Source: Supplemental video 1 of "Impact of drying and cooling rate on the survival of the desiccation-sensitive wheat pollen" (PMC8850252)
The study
The authors want to store wheat pollen at ultra-low temperature. They dry mature pollen slowly or quickly to different water contents, cool and rewarm it slowly or fast, and test viability, the thermal behaviour of its water, and its appearance under a cryomicroscope.

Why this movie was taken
It shows fresh, undried pollen under the slow programme, for comparison with dried pollen and with fast cooling (150 °C per min). Mature pollen of spring wheat line TRI 3633 was dusted dry onto a glass plate in a temperature-controlled stage on a light microscope. There is no stain or fluorescent marker; brightness and colour are those of transmitted light. Single panel. The stage was cooled from 0 to −40 °C and warmed again at 1 °C per min. Time-lapse, 1 frame per 5 s. The red label gives the phase (cooling or heating) and the stage temperature, not the time. No scale bar is seen in the first and last frames. Grains can shift position in the chamber.

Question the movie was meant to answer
Does the look of fresh pollen grains and their surroundings change during slow cooling and rewarming, and if so how and at what temperatures?

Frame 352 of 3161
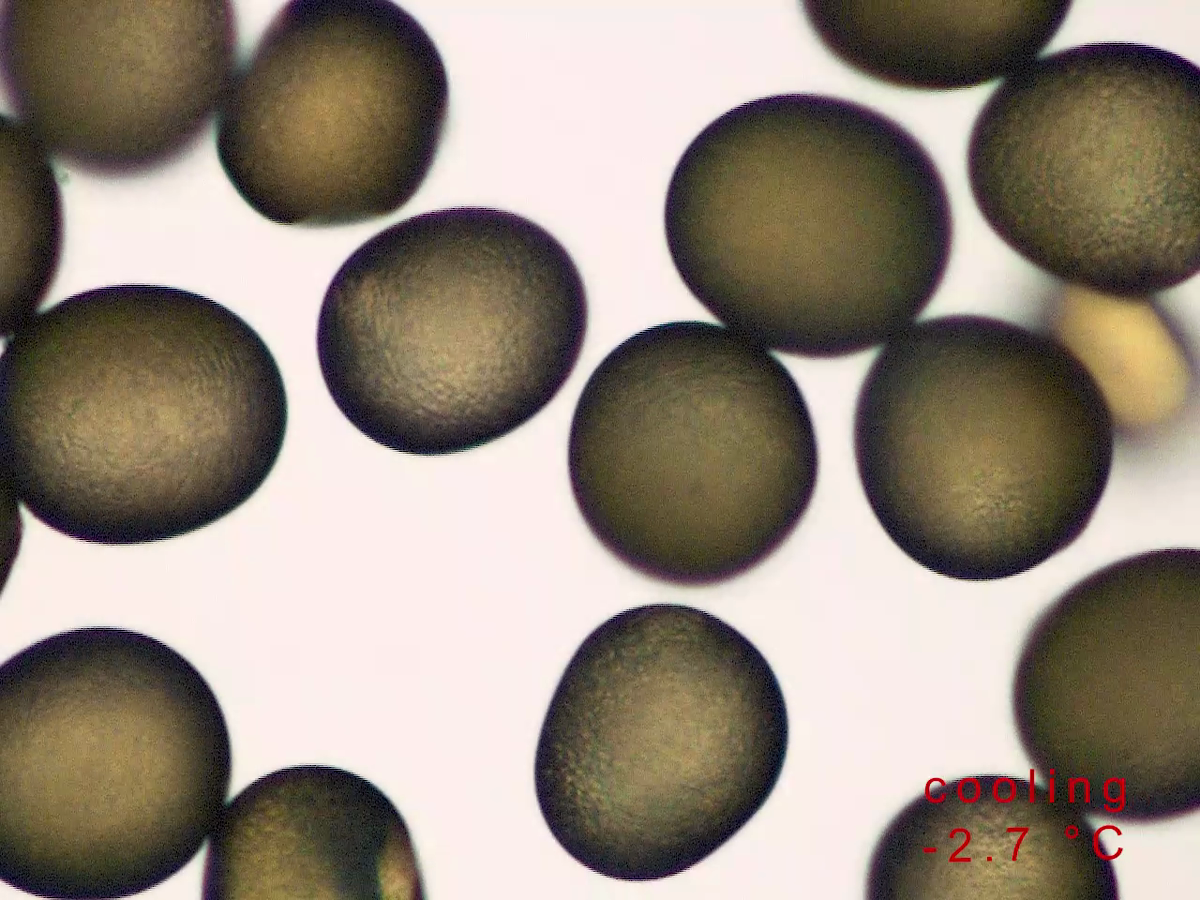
Each mature wheat pollen grain is a living male gametophyte: a large vegetative cell packed with starch and sugars, carrying two sperm cells inside a thin cellulosic intine and a sculptured exine with a single pore. Normally it lands on a stigma, takes up water and germinates within minutes, so grass pollen is shed wet, metabolically active and poorly protected against drying. That water is also the hazard in cold storage, because ice growing inside the cytoplasm can rupture membranes. Slow cooling asks whether the water stays supercooled, freezes inside the grain, or leaves it to form ice outside. These grains lie in air rather than in liquid, so water would have to leave mainly as vapour or through contact with frost.

At −2.7 °C most grains still look fully hydrated, plump and smoothly rounded, although the one cut by the lower edge of the field already carries a small hollow and has probably lost some water. Their dense contents, probably mostly starch, together with refraction at the grain–air boundary make them nearly opaque, hiding the sperm cells; the fine surface grain is probably exine sculpture. The small, pale body is perhaps an aborted, starch-poor grain. No frost or droplets are visible between grains, and nothing suggests internal freezing, so their water is probably still liquid. Appearance alone cannot establish viability.

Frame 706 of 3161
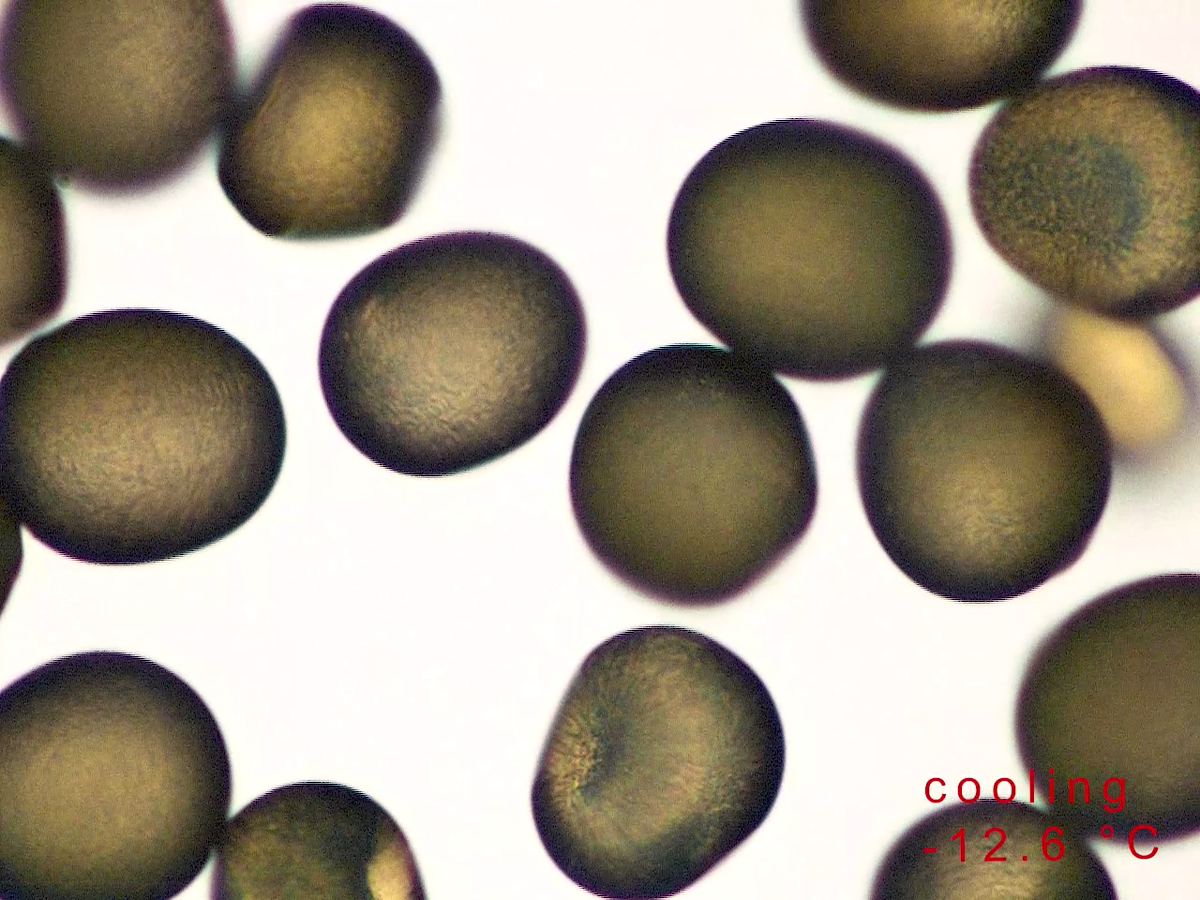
Some grains are now losing volume while most hold theirs. In the lower-centre grain the wall begins to dimple between −4 and −6 °C and deepens into a curved hollow by −7.6 °C. The upper-right grain develops a sunken patch from about −6 °C that broadens to roughly −9 °C, and both dents persist at −12.6 °C. The grain at upper left also becomes slightly more angular.

The vegetative cell is probably losing water as vapour to the dry chamber air or to colder, frosted surfaces out of view. As turgor falls, the flexible wall buckles inward, as in other drying grass pollen. The grains that dent first may have started drier or have leakier membranes or walls.

The gradual onset argues against internal freezing, which usually darkens a cell abruptly. The other grains stay plump with unchanged texture, and no frost is seen between grains, so their water is probably supercooled, though opaque contents could hide small ice crystals.

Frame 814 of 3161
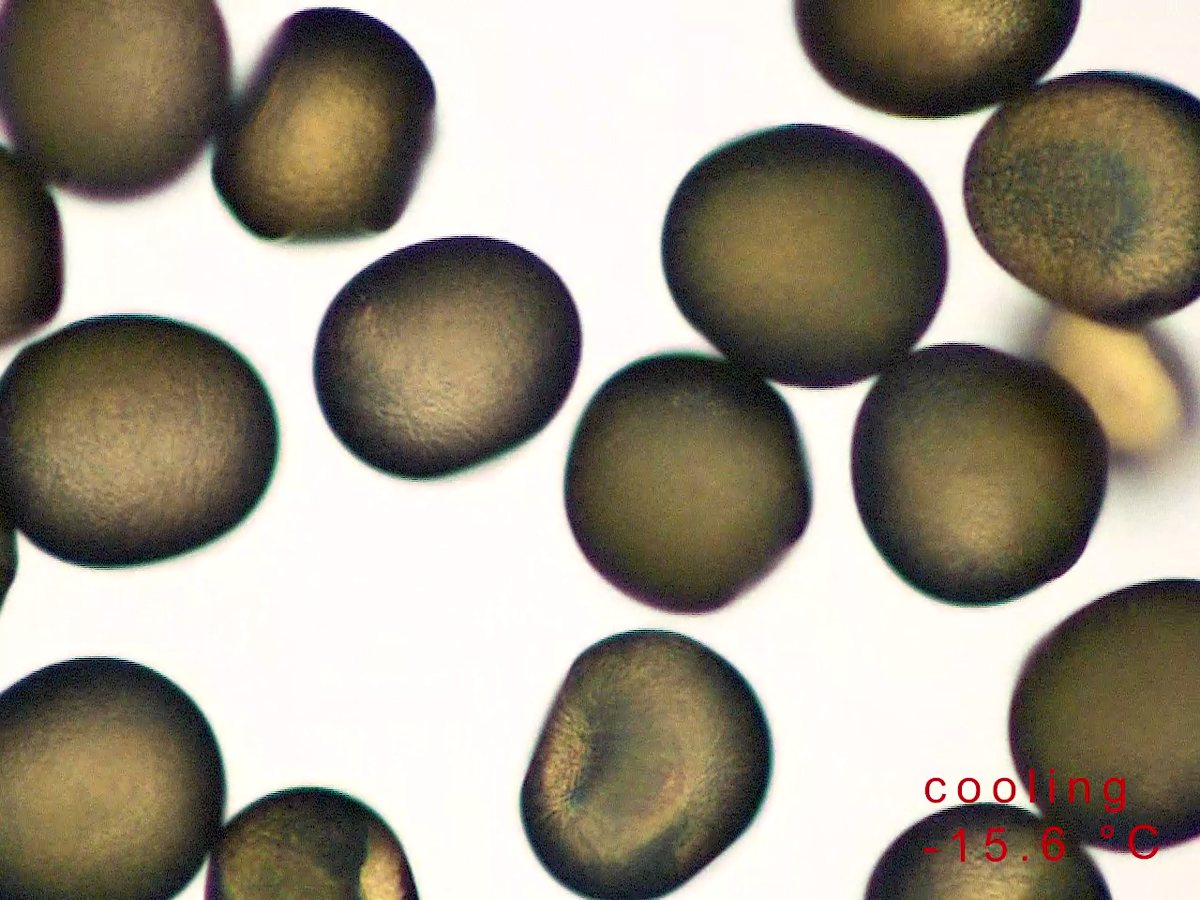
Down to −15.6 °C, the grains pass through another 3 °C of cooling with little visible response, and water loss seems to be slow. The two dented grains keep their hollows without collapsing further. The lower grain of the touching trio becomes slightly more angular on its free lower flank, where the wall flattens between two blunt corners, and its right-hand neighbour shows a similar small corner. This fits a slight further fall in turgor, but a focus shift at the end sharpens edges and folds, so the apparent extra relief in the lower-centre hollow may not be real.

No grain darkens or swells abruptly, and no frost appears between them. Their water is therefore probably still mostly supercooled. Dissolved sugars lower the freezing point by only a few degrees, so a lack of effective ice nuclei probably matters more. Air gaps would also help, because ice forming in one grain could not easily seed a grain it does not touch.

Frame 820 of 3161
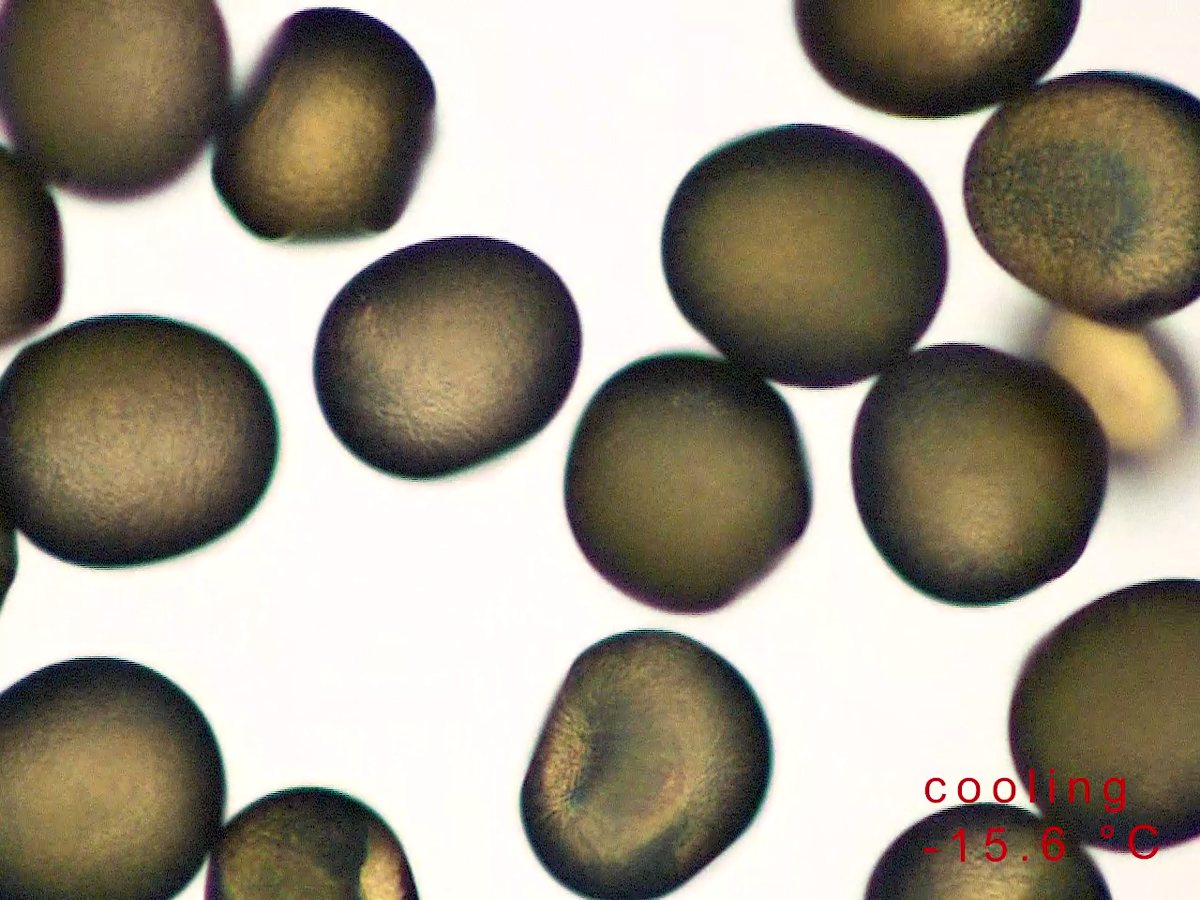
The pollen grains do not visibly change while the stage cools by about 0.2 °C around −15.6 °C. The two dented grains keep the same hollows, the angular grains keep their corners, and the plump grains keep their outlines and opacity. No grain darkens, and no frost appears in the air gaps.

At 1 °C per minute this is only about ten seconds. That is too short for slow vapour loss to reshape a wall, so the stillness does not show that dehydration has stopped. Freezing of supercooled cytoplasm could happen within such a short time once ice nucleates, but no grain shows a sign of it here. The water in most grains is therefore still probably supercooled, although their dense contents could hide small ice crystals.

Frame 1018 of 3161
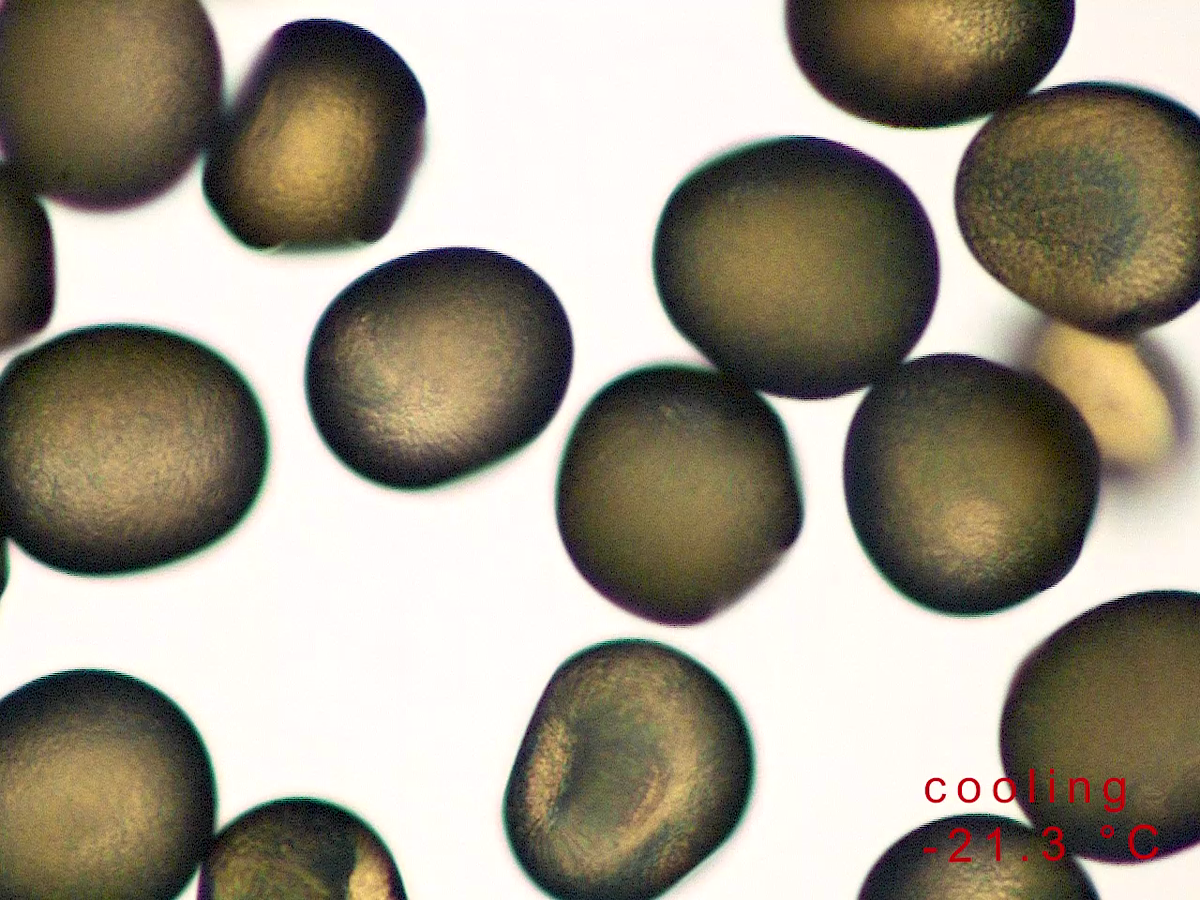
The grains are still losing a little water as they cool to −21.3 °C, and the shrinkage stays confined to walls that had already begun to yield. In the lower-centre grain the hollow narrows and its far rim rises into a ridge, while the left wall straightens; it folds gradually, although slight rolling may exaggerate this. Because the relief keeps developing, the hollow noted earlier is unlikely to be only a focus effect. The lower grain of the trio flattens further along its free flank, sharpening its corner. Once a wall has buckled, further loss of volume is probably taken up by bending there rather than by making new dents.

Most other grains keep their outline and opacity. No grain darkens abruptly and no frost appears between them, so widespread freezing is still not evident. Supercooled water has a higher vapour pressure than ice at the same temperature, so any frost out of view could keep drawing vapour, though more slowly as the cold deepens.

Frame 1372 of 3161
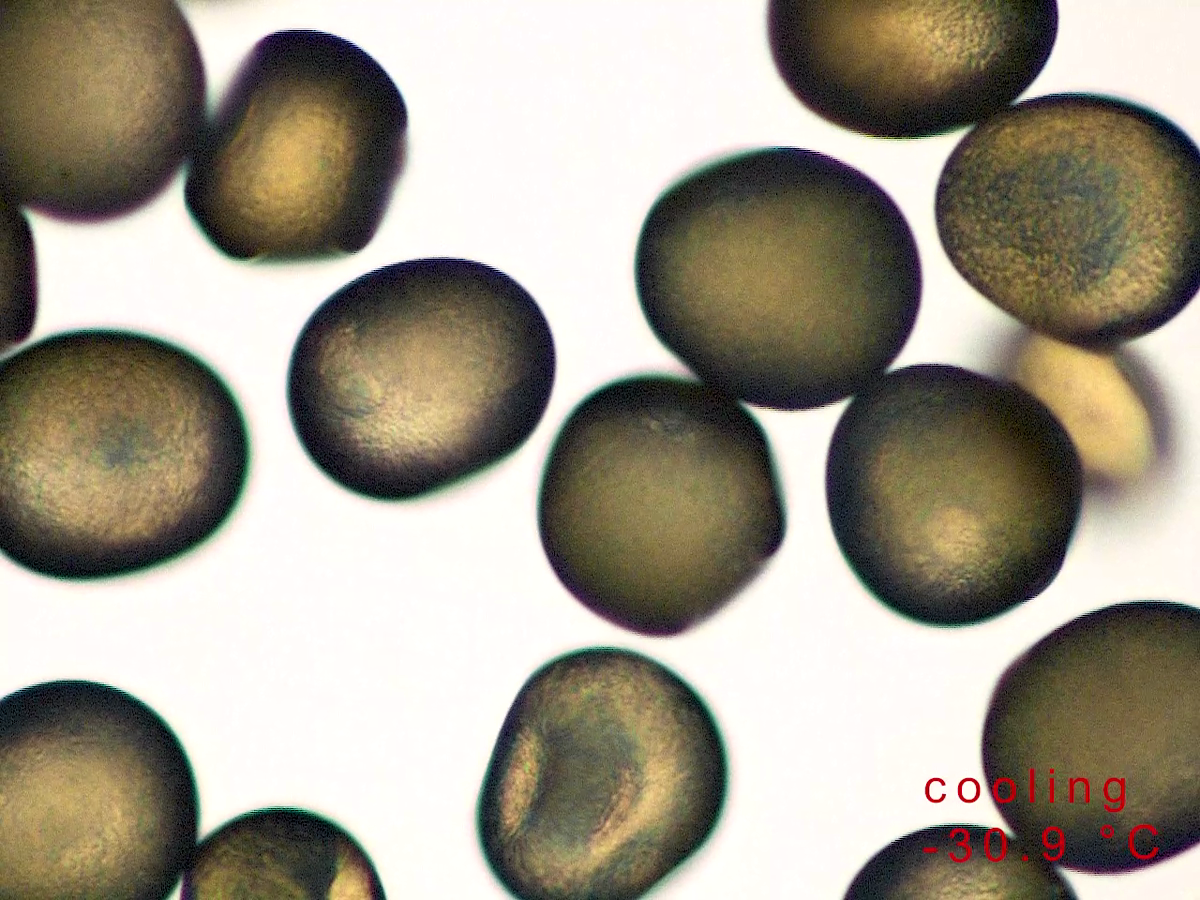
More grains are now losing enough water to buckle, even as the stage falls from −21.3 to −30.9 °C. The oval grain at the left edge, smoothly plump until about −26 °C, shows a small central patch at −27.8 °C that persists, resembling a shallow version of the upper-right grain's hollow. Its isolated neighbour develops a small crease on its flank from about −23 °C. The older hollow in the lower-centre grain becomes slightly more sharply folded. This corrects my suggestion that further loss would be absorbed only by walls already bent: the dry, plump grains are probably reaching their own buckling point later.

The grains neither swell nor darken abruptly, and no frost appears between them. Slow vapour loss still explains the dimples better than expanding internal ice. Yet supercooling becomes harder to sustain as the grains approach the roughly −38 °C limit for small droplets of pure water; solutes lower that limit, but hidden freezing cannot be excluded.

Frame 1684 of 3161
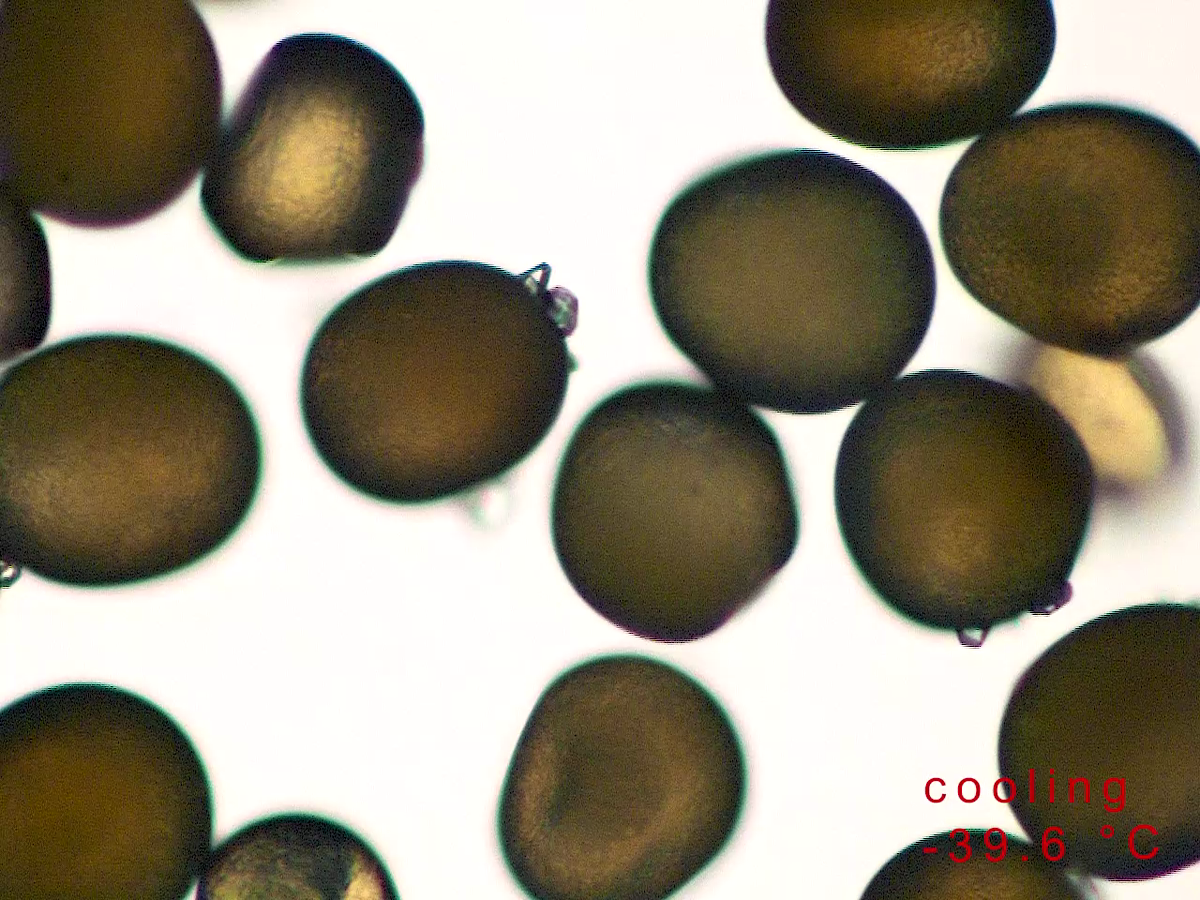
The grains' supercooled water is now freezing internally, one grain at a time. Each grain switches from translucent to dark within ten seconds, as many small ice crystals scattering light would make it; supercooled bamboo leaf tissue likewise darkens at random as it freezes (PMC4292310). A grain at the lower edge goes first at −33.1 °C, the isolated grain follows at −33.7 °C, and most others between −34.2 and −34.7 °C. A grain at the upper edge holds out to −36.7 °C, and the trio's lower and upper-left grains to −38.2 and −39.2 °C. This sudden switch makes extensive hidden freezing earlier unlikely.

The isolated grain and the trio's lower grain each widen by about 2% in area as they darken, and the left oval loses its dent while the other hollows fade, probably because expanding ice pushes the walls out. Small bumps appear on the isolated grain as it darkens, then grow into faceted crystals, with others on the trio's right-hand grain. Expansion probably forces out some water, which freezes; vapour from grains still supercooled may then feed the crystals.

Freezing does not spread readily by contact: the trio's other two grains freeze four and five minutes after their touching right-hand neighbour. The angular upper-left grain and pale body do not darken, perhaps because they hold less freezable water. Internal ice threatens membranes, but death is not shown.

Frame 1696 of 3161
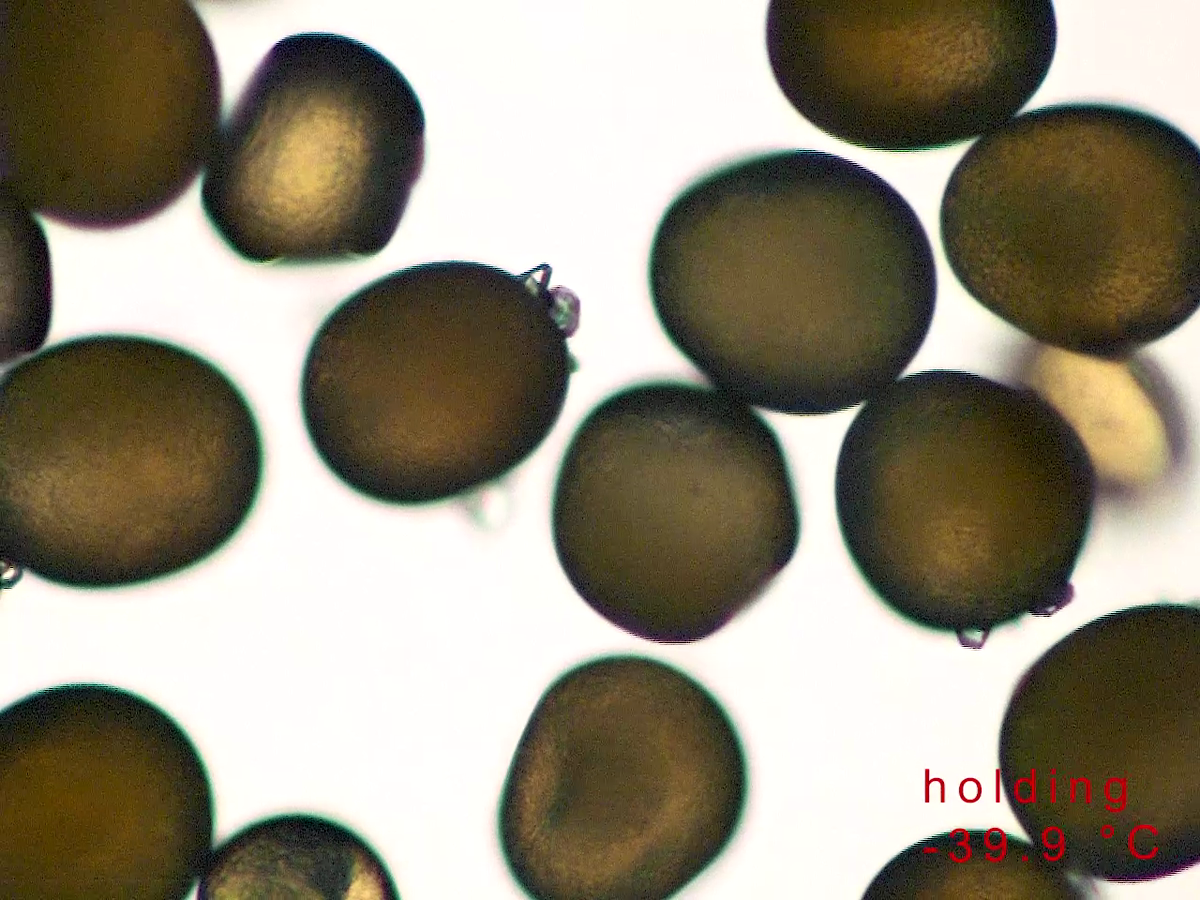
The frozen grains stay as they are as the programme changes from cooling to holding and the stage settles at −39.9 °C. No further grain darkens abruptly, walls pushed out during freezing do not sink back, and the lower-centre grain keeps its shallow hollow. Most of the water able to freeze in the dark grains has probably already done so, leaving a very viscous, sugar-rich residue among the ice crystals.

The trio's lower and upper-left grains, the last to freeze, keep their new, duller look. They still let more light through than most grains that froze earlier, perhaps because nucleation at a colder temperature gave finer ice that scatters less.

The faceted crystals on the isolated grain and the trio's right-hand grain barely change. Vapour is scarce at this temperature and only about 20 seconds have passed, so this does not show that their growth has ended. The angular upper-left grain and the pale body still show no sign of ice.

